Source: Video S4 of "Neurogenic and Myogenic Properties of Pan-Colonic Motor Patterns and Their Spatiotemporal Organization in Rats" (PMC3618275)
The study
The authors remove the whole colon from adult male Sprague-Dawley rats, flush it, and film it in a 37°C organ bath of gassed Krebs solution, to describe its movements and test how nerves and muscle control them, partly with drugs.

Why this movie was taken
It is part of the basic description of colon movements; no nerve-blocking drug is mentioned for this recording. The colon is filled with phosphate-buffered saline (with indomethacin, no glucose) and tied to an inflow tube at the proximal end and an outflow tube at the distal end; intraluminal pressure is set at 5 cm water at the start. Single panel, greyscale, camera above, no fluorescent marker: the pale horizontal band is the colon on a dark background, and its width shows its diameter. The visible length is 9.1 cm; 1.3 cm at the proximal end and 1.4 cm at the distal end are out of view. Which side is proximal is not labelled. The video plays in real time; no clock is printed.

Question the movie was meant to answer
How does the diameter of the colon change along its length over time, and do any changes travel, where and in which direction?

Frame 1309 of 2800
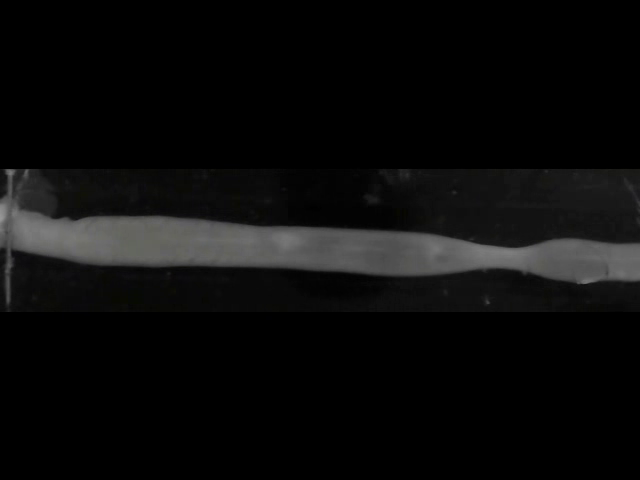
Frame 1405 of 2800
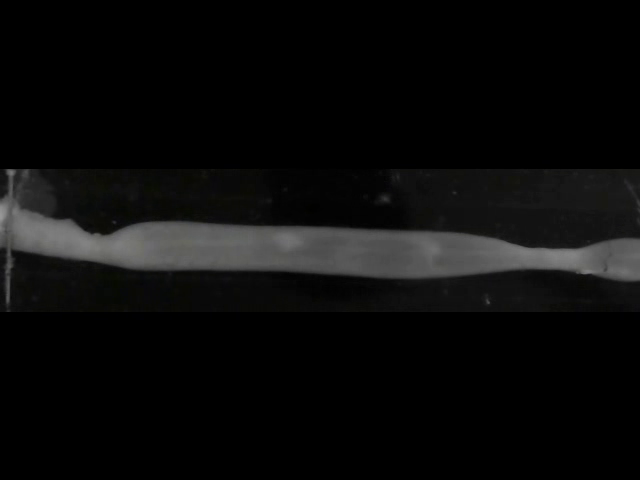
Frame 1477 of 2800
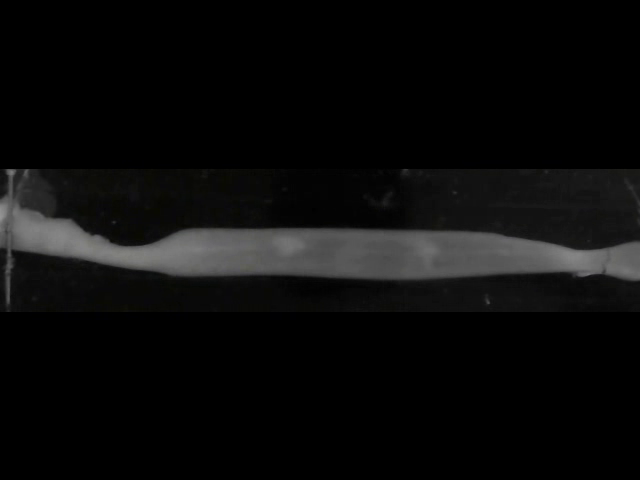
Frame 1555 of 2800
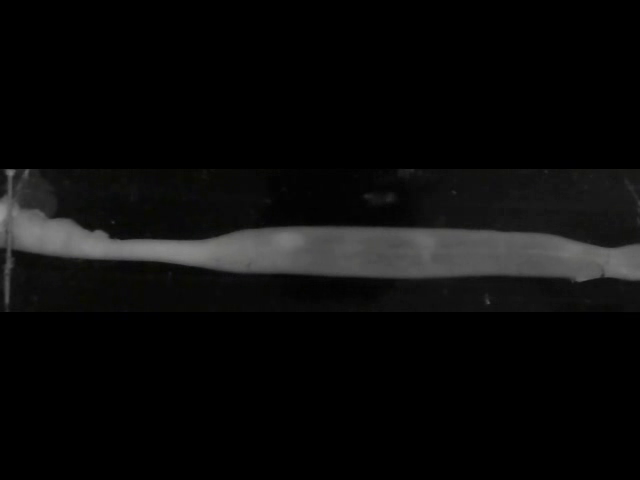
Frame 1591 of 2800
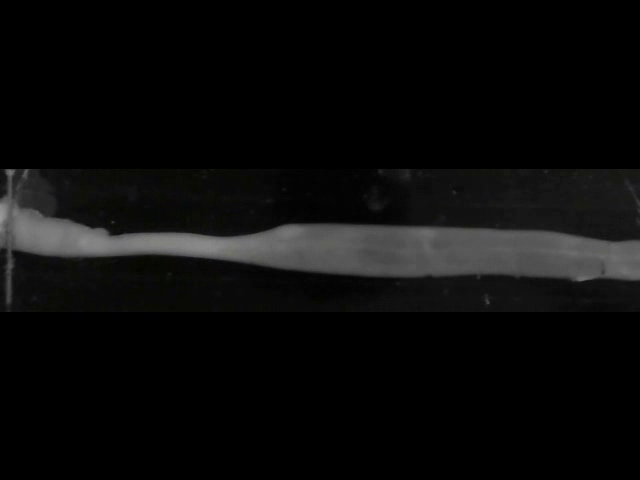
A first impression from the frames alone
The short-ring rhythm drops a beat when the wall is most distended. Seen: the dark-spot region narrows near 320 (first contraction), then starts rings near 799 and 1199. A repeat at the roughly 400-frame interval would fall near 1600. At 1591-1678 the region is instead wide and smooth-edged, with no ring, although it is about as distended as at any time. It narrows only when the long front arrives (about 1741), and no ring starts there again until about 2617. Inference: stretch alone does not set off rings. Either descending inhibition ahead of the long contraction silences the ring site, or the long contraction resets its timing. Established: descending inhibitory enteric pathways exist; nothing in this movie tests them.

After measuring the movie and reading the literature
Ring-free pause before a long contraction
In this rat colon the usual ring site stays wide and ring-free for about 25 seconds before one long contraction, which reaches it about 13 seconds later than a ring would have been expected, but with so few rings this does not show that a beat was skipped or why.

The claim that needs testing is that an approaching long contraction (LDC) makes the colon skip one of its short rings. The decisive test, many ring intervals with and without an LDC, cannot be run: this movie has one LDC and two rings before it, and the other three movies have no ring train before an LDC.

The pause is real. Beside the dark spot the wall widens from 30 px at frame 1231 to 50 px at 1651. A local-narrowing index that reaches -10.5 to -15.2 px for the last ring at x=460-520 stays between -0.5 and -2.9 px in frames 1500-1650. Thresholds agree.

A whole missed beat is not shown. At x=440 the half-fall intervals are 450, 405, then 565 frames to the LDC, so the site is narrowed about 13 s late by the LDC itself. Of 11 neighbouring positions, the last interval is the longest at 7 and not at 4, the distal ones. This counts against my first reading, that the LDC arrives on schedule, and I have narrowed it. The first interval also starts from a partial contraction, so the baseline is a single ring interval. The later silence depends on position: the next ring reaches half-fall near 2290-2330 at x=540-560 but near 2590 at x=440.

The widening is largely fluid pushed from the proximal colon: the volume proxy falls there and rises in the middle while the visible total barely changes. Whether inhibitory nerves also relax the wall is untested. The paper describes a relaxation ahead of LDCs.

Figure 1d of the paper plots this episode with four other LDCs. By eye, 3 of 5 have a ring within about 30 s ahead of the front, and 2 of 5 do not. In one of the three, the ring fades as it enters the wide zone, which favours inhibition. Ring spacing across the recording is roughly 26-72 s, so the interval before this LDC, about 54 s, is not unusual; my by-eye 44 s for it in the figure disagrees with the movie, which I trust more. After blockade of nitric oxide synthesis typical LDCs vanished while distal rings went on, so that experiment cannot decide.

The nearest paper is the source. A later rat study shows rings distal to a persistent proximal contraction; rabbit work notes that refilling alone does not immediately trigger a contraction. Verdict: an ordinary ring-free pause, plotted in the source; ordinary variability about 0.55, inhibitory delay about 0.3.

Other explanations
1. Descending inhibition delays the ring (about 0.3). For: delay at 7 of 11 positions; paper describes a relaxation ahead of LDCs; a ring fades in the wide zone ahead of one LDC, and no ring is seen before the first LDC. Against: rings within about 30 s ahead of 3 of 5 LDCs; passive filling suffices for the widening. Untested: the paper's nitric oxide synthesis blocker abolished typical LDCs while distal rings persisted (Figure 5d), so it cannot decide.
2. LDC resets the ring clock (about 0.1). For: distal half-fall intervals after the LDC are 505-540 frames at x=540-560. Against: about 865 at x=440; roughly 37 s after another LDC front. Only one event is measured.
3. Over-stretch or trapped pressure prevents ring closure (about 0.05). Pressure not recorded in the movie.
4. Artefact (below 0.01): dark-spot segmentation gaps confined to x about 435-440.

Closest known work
Nearest: PMC3618275 (opened; source). Same event plotted, relaxation ahead of LDCs and variable ring frequency stated. Left as new: only the interval comparison, in one LDC, undecided.
PMC11101669 (opened in passages): rat colon after yeast extract; proximal colon stays contracted, distal colon relaxed with several RPMCs. Differs in treatment; shows that rings can occur distal to a contraction.
PMC3997013 (opened in passages): rabbit distal colon, variable intervals (30.19 +/- 23.3 s); fluid return does not immediately trigger another contraction. Different species, no ring/LDC comparison.
PMC8355373 (not opened; abstract): mouse, excitatory and inhibitory inputs fire distally long before the contraction arrives.

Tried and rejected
My earlier claim that the LDC takes the place of the next ring on schedule: narrowed, since 7 of 11 positions are late and at x=540 the interval (460) exceeds both earlier ones. Hidden weak ring in 1500-1650: none found with an index that detects both rings; at x=380-400 the index misses the rings too, so it says nothing there. Statistics on ring intervals: not possible, figure maps could only be read by eye. Searches: seven, no ring-to-LDC interval analysis found.

